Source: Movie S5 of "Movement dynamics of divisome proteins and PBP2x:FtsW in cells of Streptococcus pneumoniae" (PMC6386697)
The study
The authors use TIRF microscopy of live, unencapsulated Streptococcus pneumoniae D39 cells to follow fluorescently tagged division proteins, including the tubulin homolog FtsZ, which forms rings at division sites.

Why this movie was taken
It tests how FtsZ behaves when its GTP handling is altered. The cells appear to be the ftsZ(G107S) merodiploid; the text also describes an ftsZ+ comparison strain. FtsZ(G107S) is probably defective in GTP binding and makes cells temperature sensitive, with 37 °C still permissive. A low level of FtsZ-sfGFP is made from a second, zinc-inducible gene copy and acts as the tracer (white on black); untagged mutant FtsZ is also present. The paper names mature septal, nascent and equatorial FtsZ rings; none is labelled here. Single panel, many cells, no cell outlines. One frame per second, 0 to 180 s (clock printed). Scale bar 1 µm.

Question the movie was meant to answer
Does FtsZ-sfGFP move within rings in this mutant, and if so, in which directions and how fast?

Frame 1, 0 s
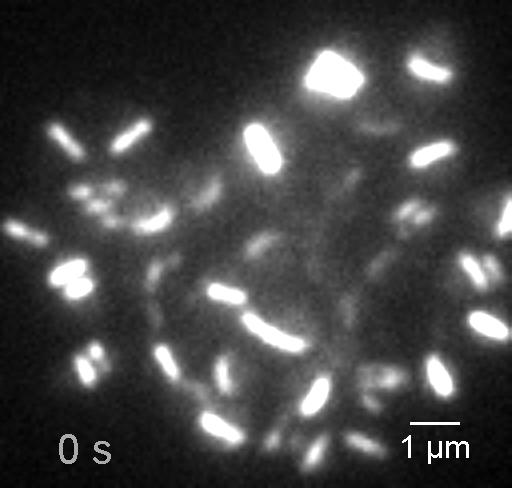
Each dividing pneumococcus builds its division site on FtsZ, a tubulin homolog whose membrane-tethered filaments gather into a ring around the ovoid cell and recruit the wall-synthesis machinery. In bacteria studied so far, these filaments treadmill: GTP-bound subunits join one end, hydrolysis promotes loss from the other, and the filament appears to travel although its individual subunits stay put. The G107S change probably weakens GTP binding, so the movie asks whether filaments still move, which way and how fast. The FtsZ-sfGFP tracer may copolymerise with untagged mutant FtsZ, so what moves could be mixed polymer.

At the start, the mutant still assembles FtsZ at many division sites. Most bright bands are about 0.8–1 µm long, as expected for rings seen edge-on across the cell, so the defect does not prevent ring formation. The brightest are probably dense, mature septal rings, but they are saturated and would hide internal movement. Elsewhere FtsZ forms dim, broken arcs and paired patches, perhaps nascent rings with few filaments, although rings lying farther from the coverslip would also look faint in TIRF. These sparse structures offer the best chance of following filaments; one frame cannot yet show whether they move.

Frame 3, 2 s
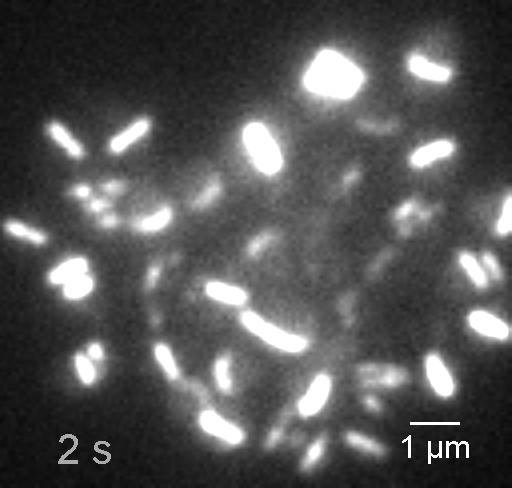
The mature-looking FtsZ rings hold their place over these two seconds, and no filament can yet be followed in one direction. That does not argue against treadmilling. At the roughly 30 nm/s reported for FtsZ in other bacteria, a filament end would advance only about 60 nm, well below the blur of the microscope. A dense ring could also exchange subunits constantly without changing its outline.

The sparse structures hint at faster rearrangement. In the paired patches toward the right of the group, FtsZ goes from two similar short bars to an uneven cluster, stronger on one side. Filaments may be gaining or losing subunits there, or the membrane may be shifting slightly in the TIRF field; two seconds cannot separate these. Rings and background brighten together across many cells, which is better explained by focus or illumination than by simultaneous FtsZ assembly.

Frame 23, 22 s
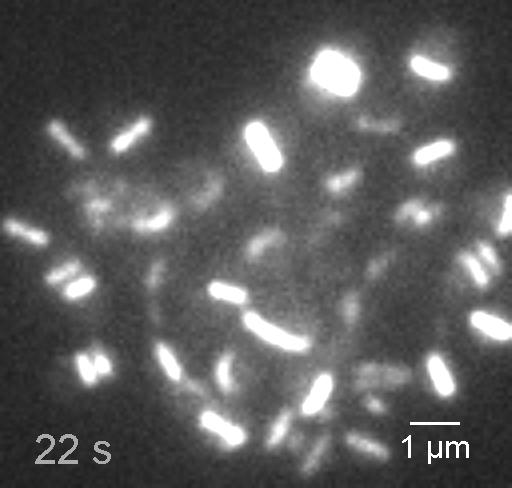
The mutant's FtsZ now travels along sparse division planes, while dense mature rings keep their outline. In the lowest pair on the colony's left, a spot beside a septal band moves steadily down its own plane, its centre advancing about 0.26 µm in 22 s, or roughly 12 nm/s. In the uneven cluster at right, a patch that brightens on one side by 4 s crosses the structure by about 0.3 µm, nearer 17–20 nm/s. In both, the rear end leaves as the front end advances, one way and at a steady rate. That is what treadmilling filaments would do: subunits join at the front and leave at the back. Simple lengthening would leave the rear in place, and a focus shift would not move two neighbours along their own planes.

Neighbouring structures also change in opposite ways. A patch near the colony's lower edge brightens by about 12 s as the adjacent band dims, and the four-spot cluster at left fades into haze. Bleaching probably contributes to the widespread dimming but cannot explain the gains. FtsZ(G107S) therefore still permits directional movement, probably by treadmilling; whether it runs both ways around one ring is not yet seen.

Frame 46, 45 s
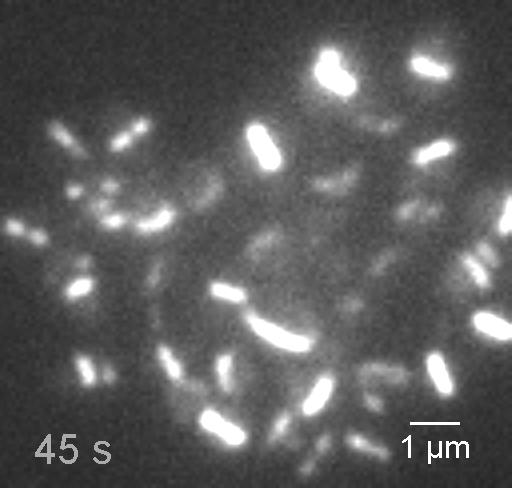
The mutant's FtsZ finishes crossing one division plane and clears from another. In the lowest left pair, the travelling spot keeps going the same way, advancing about 0.17 µm more by 45 s as it slows to roughly 9 nm/s and fades near the far end of its plane. From about 33 to 37 s a second, fainter patch lights up behind it and briefly makes the pair look like a full bar, then fades. The run thus probably ends with filaments leaving the TIRF zone around the cell's curve, or losing subunits there.

In the compact pair just above, one band breaks between 26 and 34 s into two spots about 0.6 µm apart; the outer spot then nearly vanishes and the other fades, while the parallel band persists. Opposite-moving filaments could open such a gap, but so could depolymerisation in the middle, so direction there stays unproven.

The hazy cluster higher up gains distinct spots from about 34 s, including one beside the bright arc, so its fading was not simply bleaching. Dense rings mostly keep their positions and outlines.

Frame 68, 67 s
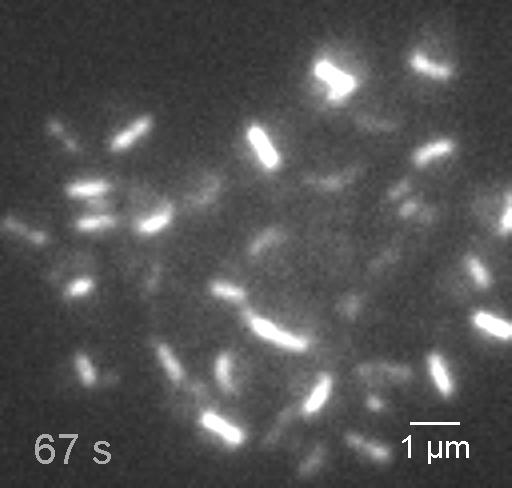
The mutant's FtsZ gathers from scattered patches into two ordered bands in the hazy cluster at left, and on one plane it approaches from both sides. The upper pair of spots starts about 0.7 µm apart and closes steadily to roughly 0.4 µm by 58 s, each centre shifting inward at about 7–13 nm/s, then merges into one bar by 67 s. This is the first candidate for opposite movement on one plane. The far ends of the two spots move less than the facing ends, so growth toward each other would also fit; bidirectional treadmilling is suggested, not shown. The lower spot moves outward along its own plane, away from the bright arc, by about 0.4 µm at 14–19 nm/s, to become a second bar about 0.65 µm from the first and parallel to it. Its rear end is hidden beside the arc, so growth may contribute. These are perhaps nascent rings of one cell.

Loss continues elsewhere: the dimmer band of the upper left pair fades while its neighbour, initially split, becomes continuous. The patch beside a right-edge band withdraws toward one end of its plane and disappears by 60 s. Bleaching explains the general dimming, not these gains.

Dense structures are not all fixed in outline: the brightest one, at the top, loses its upper lobe by 63 s and gains a lower one by 67 s.

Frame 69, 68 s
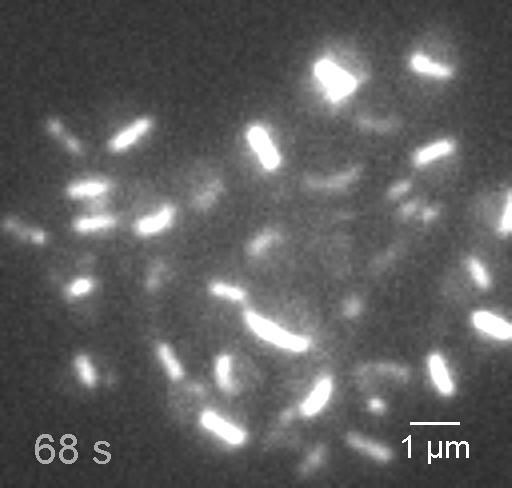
The mutant's FtsZ rings show no clear net assembly or loss in this one second. Nearly every ring brightens along with the haze between them, as at the start, and polymerisation could not plausibly accelerate in all cells at once. Refocusing or stronger illumination is more likely, so the apparent thickening of the long curved band and its neighbours does not mean they recruited FtsZ. The two parallel bands in the left cluster keep their positions.

One local difference stands out: in the small cluster at right, the outer spot gains while the spot about 0.4 µm away does not. A filament at typical treadmilling speeds would cover only tens of nanometres in this time, so this is not one filament travelling between them. Local turnover or flicker could explain it.

The brightest structure at the top also fills out as the field brightens, so its lobe changes, which I read as remodelling, may partly reflect focus and saturation.

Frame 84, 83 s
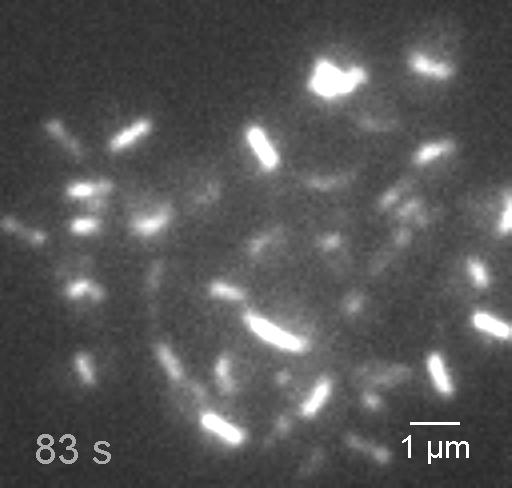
The mutant's FtsZ keeps turning over, with losses and gains side by side in the same cluster. Of the two parallel bands at left, the lower loses its inner half between about 70 and 76 s, shrinking from roughly 0.85 to 0.6 µm while its outer part stays bright. The upper also begins to shift outward, its inner end withdrawing while its outer end stays, and is uneven by 83 s. For the lower band, whose FtsZ had moved outward to get there, a trailing end that empties while the leading part holds fits treadmilling filaments reaching the visible edge of their plane, but breakage would look similar.

Just below, the compact spot gains an arm about 0.35 µm away between 80 and 83 s. That is too fast for one filament at typical treadmilling speeds, so local assembly, or a loose filament entering the TIRF zone, is likelier.

A new patch appears mid-colony by 76 s and strengthens by 83 s as most rings dim, arguing for local FtsZ accumulation. The brightest structure also swaps its lower lobe for a side lobe as the field dims, strengthening the case for real remodelling.

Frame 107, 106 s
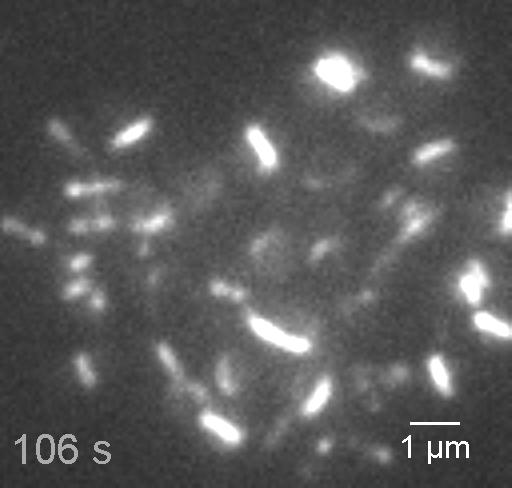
The mutant's FtsZ makes another directional run. In the cluster at right, a new spot forms near the side where the earlier run began, creeps at first, then from about 91 s advances some 0.25–0.3 µm toward the neighbouring patches by 102 s, trailing a faint thin streak. Both ends move together, at about 25–30 nm/s for these seconds and nearer 20 nm/s over the whole interval. It heads the same way as the first run, so this structure seems to keep one polarity. No opposite movement can be followed here.

FtsZ also enters a plane that had been empty. Beside the right-edge band, a second spot starts by 94 s and becomes a saturated cluster by 106 s, while most rings barely change. It lies about 0.3 µm from the band on a parallel line, so it is probably a separate ring or a separate part of a tilted one. Local polymerisation or arriving filaments could both supply it.

In the left cluster, the lower band's bright outer part fades as its inner half refills, restoring a bar about 0.9 µm long, so this plane persists while its filaments redistribute. In the compact group, a faint upper spot brightens from about 96 s and starts to shift outward.

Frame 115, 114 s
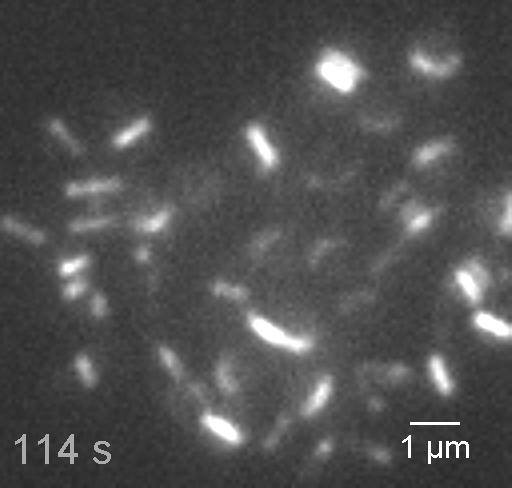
The mutant's FtsZ keeps travelling in two places. In the compact group below the two parallel left bands, the uppermost spot becomes a short bar and shifts about 0.15–0.2 µm outward over these 8 s, roughly 20 nm/s, with most of its brightening by 113 s. Across this stretch its rear end follows its front end, which fits treadmilling better than growth at the outer end alone. It gains signal while much of the field dims, which argues against a focus change. In the right-hand cluster, the spot that set off at about 91 s carries on in the same direction, more slowly at roughly 12 nm/s, now merged in outline with its neighbours.

At the top right, FtsZ extends a dim arm from one end of a bar from about 111 s, making a curved arc by 114 s. This is probably assembly, or filament arrival, around a tilted ring.

The new cluster beside the right-edge band resolves into a narrow bar with a fainter lobe. The lobe lies where the original band was, so the bright bar occupies the new plane next to it. The upper of the two parallel left bands loses its bright outer end and becomes even.

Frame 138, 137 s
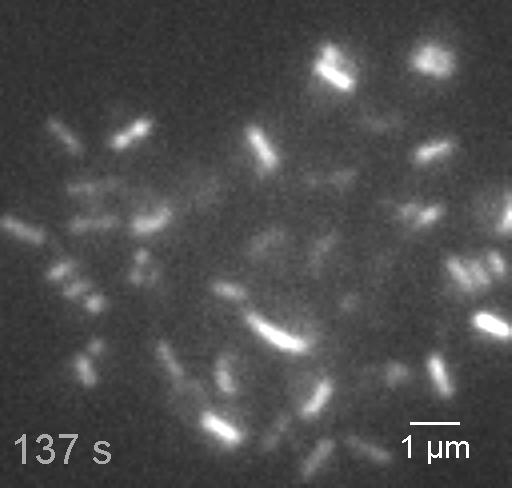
The mutant's FtsZ now occupies three parallel planes beside the right edge. The bright bar moves up its new plane at roughly 15 nm/s and dims mainly after 129 s. The original band, dimmer, reappears as a separate middle bar by 122 s. A third patch, faint at first and clear by 124–126 s, forms on the plane FtsZ had left by 60 s and travels along it at about 12 nm/s, the same way as its neighbour. By 137 s the three lie about 0.3 and 0.4 µm apart. A ring flanked by two nascent rings, as wild-type pneumococci make, would look like this; parts of one tilted ring are possible but explain the separate runs less well.

At the top right, FtsZ fills the open side of the arc between about 122 and 133 s, leaving a compact round patch by 137 s. This supports assembly around a tilted ring, without giving filament direction.

At the lower edge, a spot lengthens mostly one way into a bar of about 0.85 µm, while both parallel left bands fade. In the compact left group, the uppermost bar moves outward a further 0.25 µm or so, about 10 nm/s. Both its ends advance, so this is continued travel rather than uneven loss as it dims. Opposite movement within one ring remains unproven.

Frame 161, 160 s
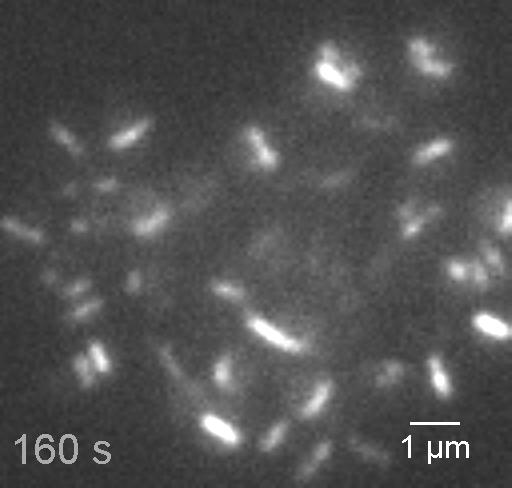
The mutant's FtsZ returns to a division plane it had left. In the lowest left pair, the dim spot brightens from 141 s, then lengthens mainly from its outer end inward, making a bar about 0.7 µm long and brighter than its fading partner by 160 s. Its leading end advances at 14–18 nm/s while the rear stays put, so its centre moves only about 9 nm/s: this looks like one-ended growth, or filaments following one another in. It enters at the same end and heads the same way as the first spot did, so the plane and its polarity seem to persist while filaments come and go. At the lower edge, a spot distinct by 152 s similarly becomes a bar by 156–160 s.

In the compact left group, the uppermost bar reaches the outer edge of its plane and fades there, ending a run of about 0.75 µm in just over a minute at 12 nm/s. In the right-hand cluster, the patch that had crossed the structure fades by about 148 s and the brightest FtsZ is then roughly 0.4 µm back, near where earlier runs began. That is probably replacement by a new patch, not backward travel.

The two parallel left bands break into isolated spots, and the rounded top-right patch reopens into an L-shaped arc, so its filling was temporary. Opposite directions within one ring remain unproven.

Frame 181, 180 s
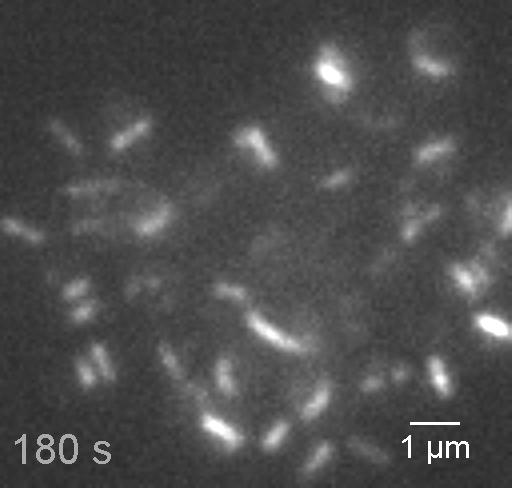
The mutant's FtsZ gives a second candidate for opposite movement. Near the lower right, a small patch separates steadily from about 160 s into two spots, about 0.25–0.3 µm apart at first and nearly 0.6 µm by 180 s. The inner spot does most of the moving, about 0.23 µm at 13 nm/s; the outer shifts only about 0.06 µm. Filaments treadmilling in opposite directions would do this, as would one filament leaving a nearly stationary patch, or middle loss with outer growth.

FtsZ also re-forms on the two parallel left planes: from 173 s the upper spots join into a faint line about 1.1 µm long, and the lower becomes a dimmer streak. At the top right, the arc thins to one bright side of a faint round outline, supporting a tilted, unevenly filled ring.

Beside the right-edge band, the third patch reaches the end of its plane and fades, while the other two bars blur together by 177 s with bright FtsZ still on the newer plane. Fading of one ring and crowding of two would explain this without their being one structure.

Overall, this mutant's FtsZ stays dynamic. Its sparse patches travel along their planes mostly at about 10–20 nm/s, as treadmilling would produce, and repeated runs on one plane go the same way; two-way movement within a ring is plausible but unproven.

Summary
FtsZ, a tubulin homolog, forms membrane-associated filaments that gather into division rings and organise wall synthesis. In bacteria including pneumococcus, GTP-driven treadmilling moves filaments while individual subunits stay put (PMC8687745). In this strain, FtsZ occupies many division sites at 0 s, so the probable GTP-binding defect does not block assembly.

Dense bands, such as the long curved one, keep their planes for 180 s, though they dim. On sparse planes FtsZ patches travel: they enter near one end, cross over tens of seconds and fade at the other. Scattered patches at left become two parallel bands by 67 s, redistribute by 106 s, fragment by 160 s and faintly re-form by 180 s. Beside the right-edge band, FtsZ enters a parallel plane at 94 s and re-enters a third by about 124 s, giving three bars by 137 s.

Bleaching, focus and saturation probably explain field-wide brightness changes, but not travel along separate planes. FtsZ(G107S) therefore still permits assembly and directional movement, probably as mixed polymer with the sfGFP tracer.

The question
Yes, FtsZ-sfGFP moves directionally in sparse rings. Clear runs include the lowest left pair (0–60 s), the right-hand cluster (3–35 s and 84–137 s), the compact left group (96–160 s, 0.75 µm) and two right-edge planes (94–145 s). In several the rear end follows the front, as in treadmilling. Speeds centre on about 14 nm/s, mostly 10–20, with a brief burst near 30. Successive runs on one plane go the same way.

Two-way movement within one ring is suggested by spots converging at left (42–62 s) and separating at lower right (160–180 s), but growth could mimic both. Dense rings are too bright to read. The same slope measurement on the study's Movie S1 (cells with normal FtsZ, all sfGFP-tagged) gives about 23 nm/s, so this mutant looks slower; in pneumococcus about 30 nm/s is reported for the FtsZ-associated protein EzrA moving with FtsZ (PMC8687745). That compares one movie of each strain, with different tagging, so the matched ftsZ+ merodiploid is still needed.

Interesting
1. FtsZ returns to planes it had left, and enters at the same end. The lowest left second bar is gone by about 75 s and back from about 135 s; a right-edge plane empties by 60 s and refills from about 110 s. MapZ, which forms a stable ring guiding pneumococcal FtsZ (PMC8687745), may mark the plane. Filaments may instead circle out of the TIRF zone and return. Recurrence: sure; cause: a guess. Test: image MapZ and FtsZ together, and vertically held cells.

2. Dense rings hold their planes while sparse ones move. Crosslinking might stabilise mature rings: in pneumococcus ZapA arrives late and is absent from nascent rings (PMC8687745). Moderately sure, because saturation hides internal turnover. Test: unsaturated imaging, FRAP, and loss of ZapA.

3. Neighbouring right-edge planes carry FtsZ the same way during overlapping periods. They might be linked rings of one cell sharing an FtsZ pool, or chance. Low confidence. Test: membrane outlines, and direction and intensity correlations within and between cells.

